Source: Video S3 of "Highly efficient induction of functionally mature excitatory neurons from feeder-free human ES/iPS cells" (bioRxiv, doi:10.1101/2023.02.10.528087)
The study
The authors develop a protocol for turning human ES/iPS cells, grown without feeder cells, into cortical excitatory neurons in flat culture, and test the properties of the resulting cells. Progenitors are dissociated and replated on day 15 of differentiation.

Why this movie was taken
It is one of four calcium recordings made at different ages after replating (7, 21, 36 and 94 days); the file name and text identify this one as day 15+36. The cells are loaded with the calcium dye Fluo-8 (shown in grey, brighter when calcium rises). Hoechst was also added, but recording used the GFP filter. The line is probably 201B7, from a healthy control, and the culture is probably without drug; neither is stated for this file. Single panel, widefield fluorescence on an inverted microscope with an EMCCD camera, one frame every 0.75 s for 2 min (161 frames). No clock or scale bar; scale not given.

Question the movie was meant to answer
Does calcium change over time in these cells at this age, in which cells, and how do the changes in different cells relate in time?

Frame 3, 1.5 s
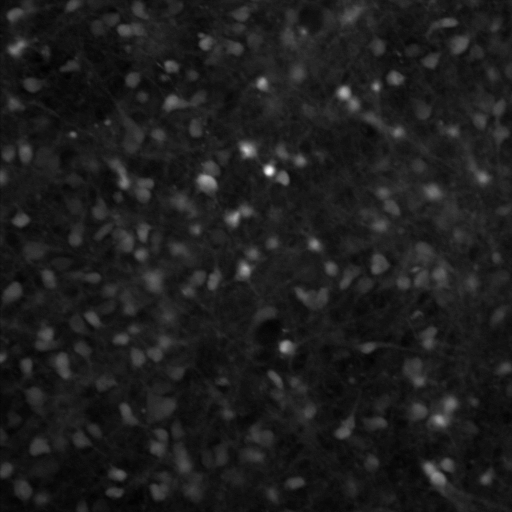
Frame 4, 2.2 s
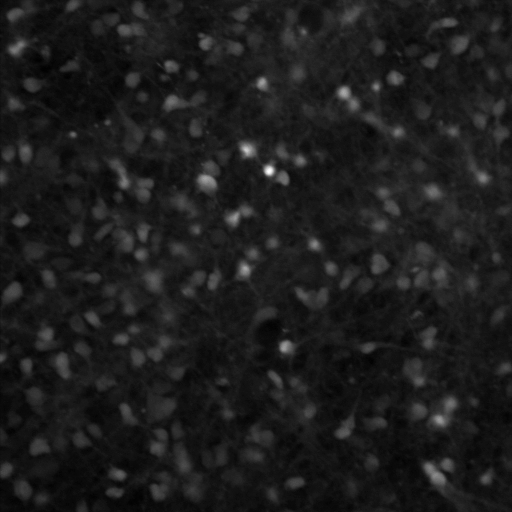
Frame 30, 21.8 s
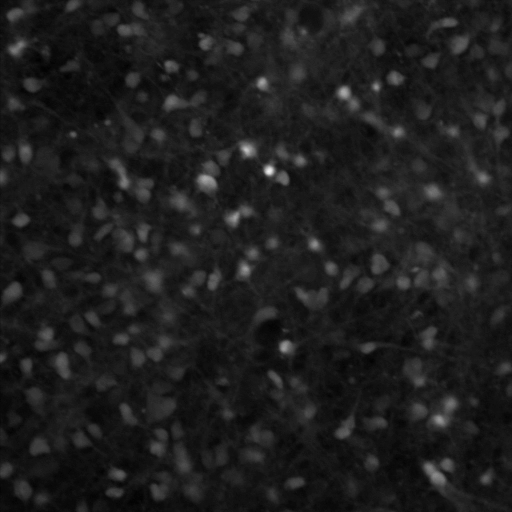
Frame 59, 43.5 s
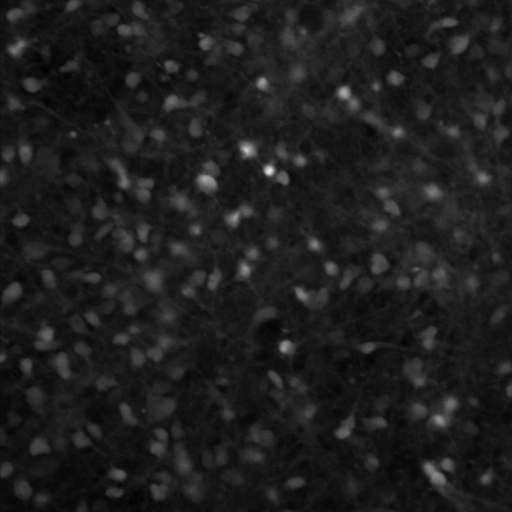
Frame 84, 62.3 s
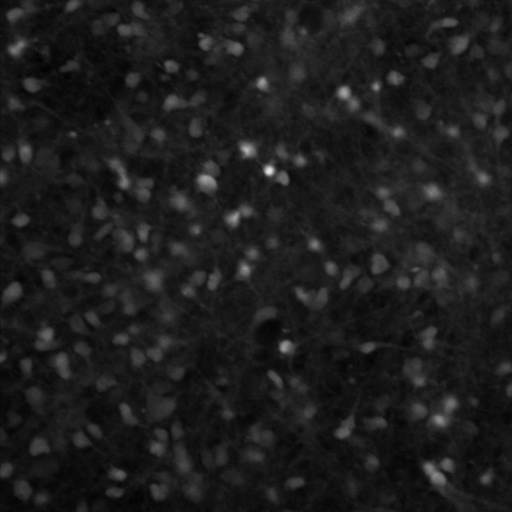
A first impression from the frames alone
A fast, weak, field-wide calcium rhythm precedes large network bursts. Earlier frame-by-frame measurements found about 52 pulses of roughly 4% in the mesh and 7% in processes, beginning in the same frame in both halves of the field in 51 of 53 cases. The kymograph shows matching fine ripple in one soma near the upper edge. By the summary's comparison, comparable pulses are absent at 7 and 21 days after replating and are replaced at day 94 by about eleven much larger bursts. The network may therefore pass through a stage of frequent, weak synchrony and then fire less often but more strongly, rather than simply becoming more active. The usual interval, 2.25 s, is exactly three frames, so the true rate could be aliased, and a frame-locked source (illumination cycle or video encoding) needs excluding. Processes changing more than the dimmer mesh, and only some somata joining, argue against lamp flicker or added stray light. A synaptic origin is inference.

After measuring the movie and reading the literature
Weak two-second network calcium rhythm before large bursts
In one recording of human stem-cell-derived cortical neurons 36 days after replating, the neurite mesh shows 53 weak shared calcium pulses in two minutes, whereas the one day-94 recording shows 11 far larger bursts; the source paper plots the day-36 synchrony, and bursts becoming rarer with age is already known.

Three things cannot be tested with these files: the cause, the true rate, and whether the change with age is maturation. There is no drug movie, no faster recording and one dish per age.

What is seen is clear. Thirty-six days after replating, 53 weak pulses cross the field in two minutes. The neurite mesh jumps by 3.8% and falls back over two or three frames. Left and right halves start together in 52 of 54 and 52 cases, and 16 of 16 tiles follow without lag.

A lamp or camera cycle was the main worry, because three frames is the commonest interval. Intervals of two to five frames occur and onset phase wanders. The pulse map draws particular cell bodies and branches, not brightness. Between 132 and 159 of 298 cell bodies rise with the pulses, against 4 of 339 and 1 of 284 in the younger cultures tested with the same event list.

Some results narrow the claim. A typical pulse lifts only 9 of 159 responding cell bodies above their own noise, and 40 of 298 fall after surround subtraction. A subset of processes rises 6.3%, but processes picked from the average image rise 3.1%, no more than the mesh. Simulation excludes a 1.2 s rhythm disguised by slow sampling, but a 0.55 s rhythm fits as well as a 2 s one. The two-second rate is therefore an apparent rate.

Days 7 and 21 lack a field-wide pulse that a quarter-strength injected copy would have revealed, although day 21 has six small mesh jumps. Day 94 has 11 bursts, with a median mesh rise of 62%.

The day-36 synchrony is not new. The paper says it appears at this age and that TTX and CNQX disrupt it. Fig. 2A plots this movie: 33 of its 35 red marks align with measured pulses, which none of 1,000 shuffles equals, provided a frame is taken as 0.70 s, not the stated 0.75 s. Supplementary Fig. 4 was not supplied.

The paper does not comment on the shift from frequent and weak to rare and strong. Kirwan and colleagues reported synchronous calcium bursts that speed up and then slow in human cortical cultures; Hyvarinen and colleagues saw short bursts at 33 per minute become fewer and longer. Glutamate-driven network bursts are the best explanation, but the synaptic part rests on the paper's drugs, not on this movie. What remains new is only the numbers for this protocol.

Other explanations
(1) Lamp, exposure or encoding flicker: about 2%. Against: spatial map, spared somata, irregular intervals, absence at days 7 and 21. A cell-free or bead control is not available. (2) Focus or stage vibration: about 2%. Against: no paired bright/dark edges in the map, fast rise and gradual decay. (3) Aliasing of a faster rhythm: about 15%, NOT excluded. Simulated at 0.75 s per frame, a true 2.05 s period gives difference skew 0.53-0.66 and 57-60 up frames; a 1.19 s period gives skew -0.38 to -0.22 and 95-101 up frames; a 0.55 s period gives skew 0.40-0.65 and 58-67 up frames. Observed: 0.58 and 66. So the 1.19 s alias is rejected but a 0.55 s (1.8 Hz) rhythm fits the shape as well, the up-frame count even better. I prefer 2 s only because 1.8 Hz network-wide bursting exceeds the rates reported in papers I read (0.18-0.55 per s; inference). (4) Blurred light from one very active cell: rejected, all 16 tiles carry it. (5) Dish-to-dish difference rather than age: about 40%, untestable here.

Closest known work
Nearest: PMC4582178 (Kirwan 2015, passages read): hPSC cortical cultures, calcium dye; synchronous bursts rise to 0.18 Hz near day 70, then fall (0.17 Hz day 77, 0.011 Hz day 100), AMPA/NMDA-driven. Same: synchrony appears, is frequent, then slows. Differs: apparent rate here is higher (0.45 per s, alias not excluded) and the day-94 bursts are large and still synchronous, where theirs became asynchronous. PMC6868015 (Hyvarinen 2019, passages read): MEA; short bursts at 33 per min become fewer and longer (11 per min); CNQX and AP5 reduce activity. Same direction as 26 to 5.5 per min here; differs in method (electrodes). PMC9578684 (passages read): iNGN network bursts near 0.27 Hz at baseline, blocked by NBQX+APV. PMC6761148 (abstract and introduction passages): glutamate-driven onset near day 30, then regular bursts shaped by GABA. PMC4870631 (not opened). Left as new: only the numbers for this protocol (rate, 3.8% mesh size).

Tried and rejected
Frame-locking at 12 periods: none. Lag between 16 tiles: none at 0.75 s. Pulse size against preceding or following interval: weak, r = 0.11 and -0.22. A 0.497 Hz line at day 21 looked like an early rhythm or instrument cycle; mapped, it sits mainly in a cluster at the top edge and a few cells and processes. Weak pulses between day-94 bursts: inconclusive; the 4 of 67 quiet-period rises above 0.5% all fall just before bursts, and tile correlation there (0.93) is dominated by burst decay. My earlier statement that a 1.8 Hz alias would look too flat was wrong: simulation shows it fits. My earlier impression that processes in general exceed the mesh was also too broad.

